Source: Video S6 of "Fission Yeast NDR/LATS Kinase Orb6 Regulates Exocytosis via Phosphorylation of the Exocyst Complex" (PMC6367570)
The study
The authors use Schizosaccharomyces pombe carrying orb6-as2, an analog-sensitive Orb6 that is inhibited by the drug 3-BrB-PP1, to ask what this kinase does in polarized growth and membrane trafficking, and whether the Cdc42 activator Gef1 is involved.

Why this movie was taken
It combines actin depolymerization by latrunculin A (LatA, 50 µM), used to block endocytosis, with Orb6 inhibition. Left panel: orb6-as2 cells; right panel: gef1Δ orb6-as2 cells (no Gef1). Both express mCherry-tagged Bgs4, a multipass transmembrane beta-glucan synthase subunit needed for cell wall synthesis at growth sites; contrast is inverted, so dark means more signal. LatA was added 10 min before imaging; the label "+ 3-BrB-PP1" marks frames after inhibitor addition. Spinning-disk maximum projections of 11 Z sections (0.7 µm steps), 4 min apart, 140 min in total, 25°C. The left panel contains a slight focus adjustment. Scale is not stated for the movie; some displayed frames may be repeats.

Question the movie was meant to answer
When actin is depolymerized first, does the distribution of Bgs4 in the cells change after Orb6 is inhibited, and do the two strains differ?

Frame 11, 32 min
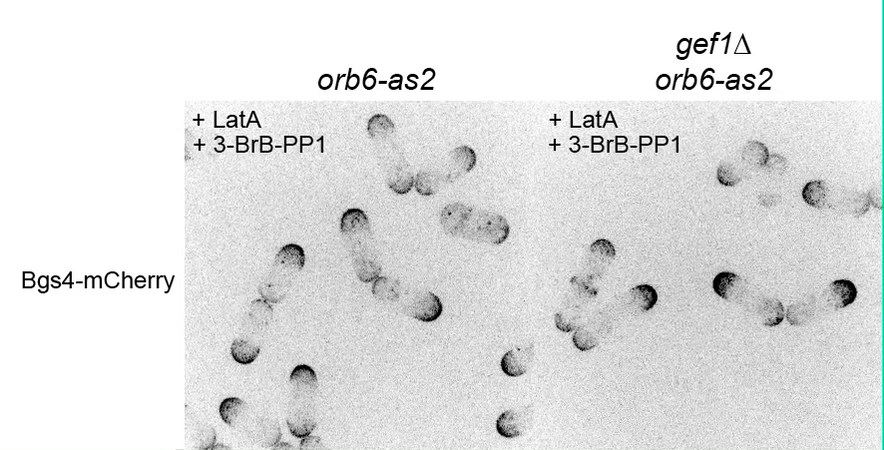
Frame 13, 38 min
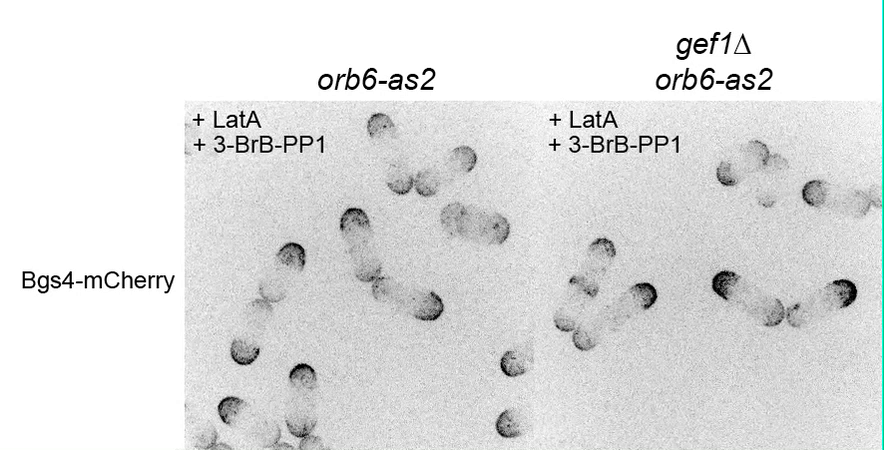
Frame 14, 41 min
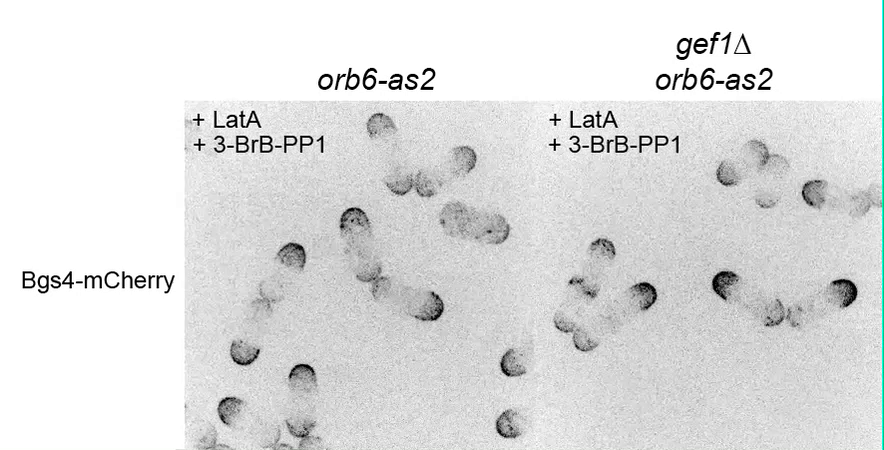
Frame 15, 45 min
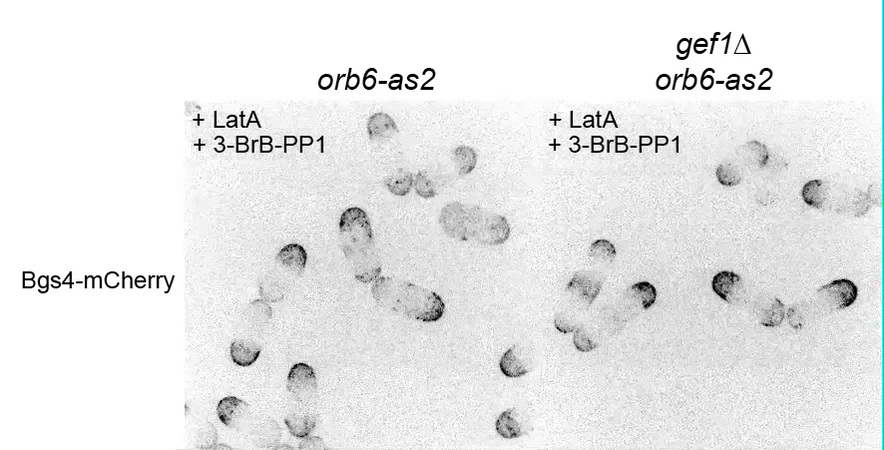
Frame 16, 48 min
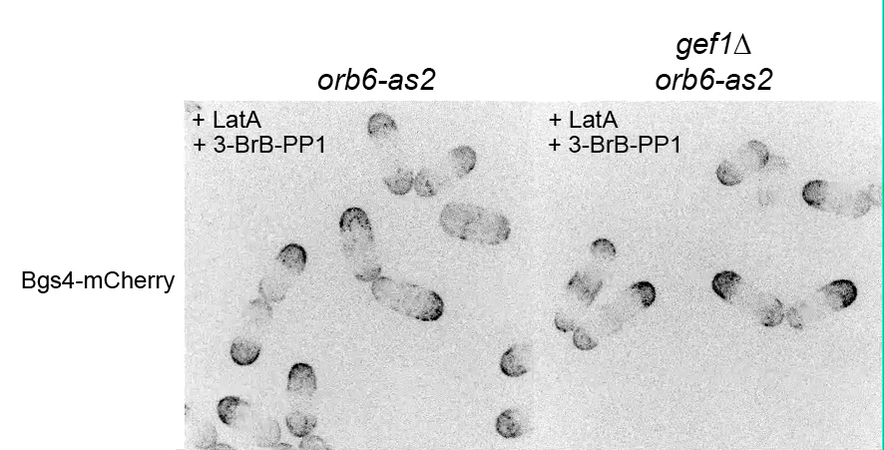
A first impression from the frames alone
A narrow mid-cell Bgs4 stripe spreads into a broad zone while its total signal stays nearly flat. Seen: the stripe at 38-41 min is a broad zone by 45-48 min and about a third of the cell's length by 108 min, then holds. The earlier measurements in the notes give little gain in total signal after 45 min. Established: the actin ring normally helps focus septum synthases, and LatA removes it. Inference: spreading is diffusion-like, fast then slow, so at the middle Bgs4 is mobile when the ring is gone while the same protein is held at tips. This would be an internal comparison of Bgs4 mobility within one cell.

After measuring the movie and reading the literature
Wall-enzyme stripe widens in one actin-free cell
In the one striped yeast cell of this movie, treated to remove actin and block the kinase Orb6, a narrow mid-cell stripe of the wall-building enzyme Bgs4 widened abruptly and then crept outward for about an hour while the Bgs4 caps at its ends kept their depth; the cause is untested.

First, the limits. This is one cell, with no second striped cell, no LatA-only dividing cell, no ring marker and no FRAP. What widens the stripe is therefore untested.

Bgs4 makes wall glucan at growing tips and, in division, at the middle. In one gef1-delete orb6-as2 cell, already in latrunculin, a clumpy mid-cell stripe is 5.6-11.5 display pixels wide in frames 10-14, 17.8 in frame 15, and about 31 at the end, a third of cell length. Bootstrap ranges before and after the step do not overlap, and the cell edges move at most about one pixel. Frames 1-10 are one held image, so the step lies about 16-20 min after that image, earlier than the listed time.

The 'nearly flat signal' is half right. Depending on the window the band gains 15-50% at the step and then 10-15%. The gain is uneven: both flanks rise, the left most, and the centre strip does not. That weakens a claim of new delivery, and display values are not linear. Squared width is not a straight line: one steep step, a moderate phase, near-plateau. Simple diffusion of a fixed pool from a thin source does not fit the whole course, though a late diffusive phase may.

The tip comparison holds for this one cell: both caps keep their half-depth (11 to 10 and 9 to 8 pixels) while fading.

Is actin loss the cause? In Video S5, with Orb6 inhibited and actin intact, bands first stay narrow at about 5-7 pixels, and in two gef1-delete cells a patchy zone condenses into a stripe. But 4 of 4 measured bands later widen to 10-21 pixels as they fade. So Orb6 inhibition could contribute; what differs here is the early, abrupt broadening without a bright septum before it. I favour loss of focusing and retrieval without actin, at about 0.5.

The source paper uses this movie only for tip retention; its text, combined PDF, Figs 2, 3 and S1 do not describe or plot the midzone under LatA. The nearest print is PMC5127554: latrunculin spreads Sbg1, a partner of the related Bgs1, to a wider division zone with more at tips. What is left is a Bgs4 time course in one Orb6-inhibited cell, a new case of a known kind. A useful test: LatA with and without inhibitor in many dividing cells, with a ring marker and FRAP.

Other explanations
1. Orb6 inhibition, alone or jointly with LatA (about 0.2). For: 4 of 4 septal bands in Video S5 widen late: 5.8 to 21, 5.1 to 13.8, 5.5 to 10.9, 4.6 to 10.4 px. Against: they first stay narrow and bright for many frames, then widen while their peak falls (e.g. 212 to 32), and follow a built septum; here there is no such bright phase.
2. Diffusion of a fixed pool (about 0.15). For: near-flat signal after f16, decelerating spread, no centre gain. Against: the abrupt step, 15-50% signal gain with it, and non-linear FWHM-squared. A ring holding and then releasing the pool would mix this with the best reading.
3. Focus, cell-roll, display or codec artefact (about 0.08). For: frame 15 background is odd, the gain is mostly on one flank, frames 1-10 repeat. Against: width persists and grows through f45, edges move at most about 1 px, caps do not change.
4. Ordinary late septum maturation (about 0.07). For: the late widening in Video S5. Against: no bright cross-plate forms here.

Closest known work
PMC5127554 (opened) is nearest: 10 min of LatA makes Sbg1 spread 'to a wider region at the division site instead of a compact ring', with more at tips; its localization dependencies are stated identical to those of Bgs1; Bgs1 spreads unevenly on the membrane in cdc15-delete cells. Same: LatA, septum-synthesis membrane protein, wider division zone, tip retention. Differs: Sbg1, not Bgs4; no time course described; Orb6 active. The S3B image itself was not viewed. Left as new: a Bgs4 time course in one Orb6-inhibited cell.
PMC4833314 (keyword passages): vesicles delivered across the furrow; Bgs4 on TRAPP-II-linked vesicles; no latrunculin passage returned.
PMC4489101, PMC5066963, PMC12574955, PMC12578440 (keyword search): no latrunculin match. PMC5106388: matches only in references.

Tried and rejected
Straight-line diffusion fit. Saturation hiding early stripe signal (at most 0.2% of band pixels above 245). Edge shift as cause of the jump (at most about 1 px). My own first statement that Video S5 septa simply stay narrow: corrected, 4 of 4 widen late. A second example: the punctate orb6-as2 cell becomes diffusely cortical without a stripe, and the lower gef1-delete cell gains weak side signal without one, so neither counts. Mean cap depth rose (6.7 to 10.1, 5.5 to 10.8 px) but its window includes the widening band; several cap lines in other cells missed the tip. Literature searches found no Bgs4 time course of this kind.

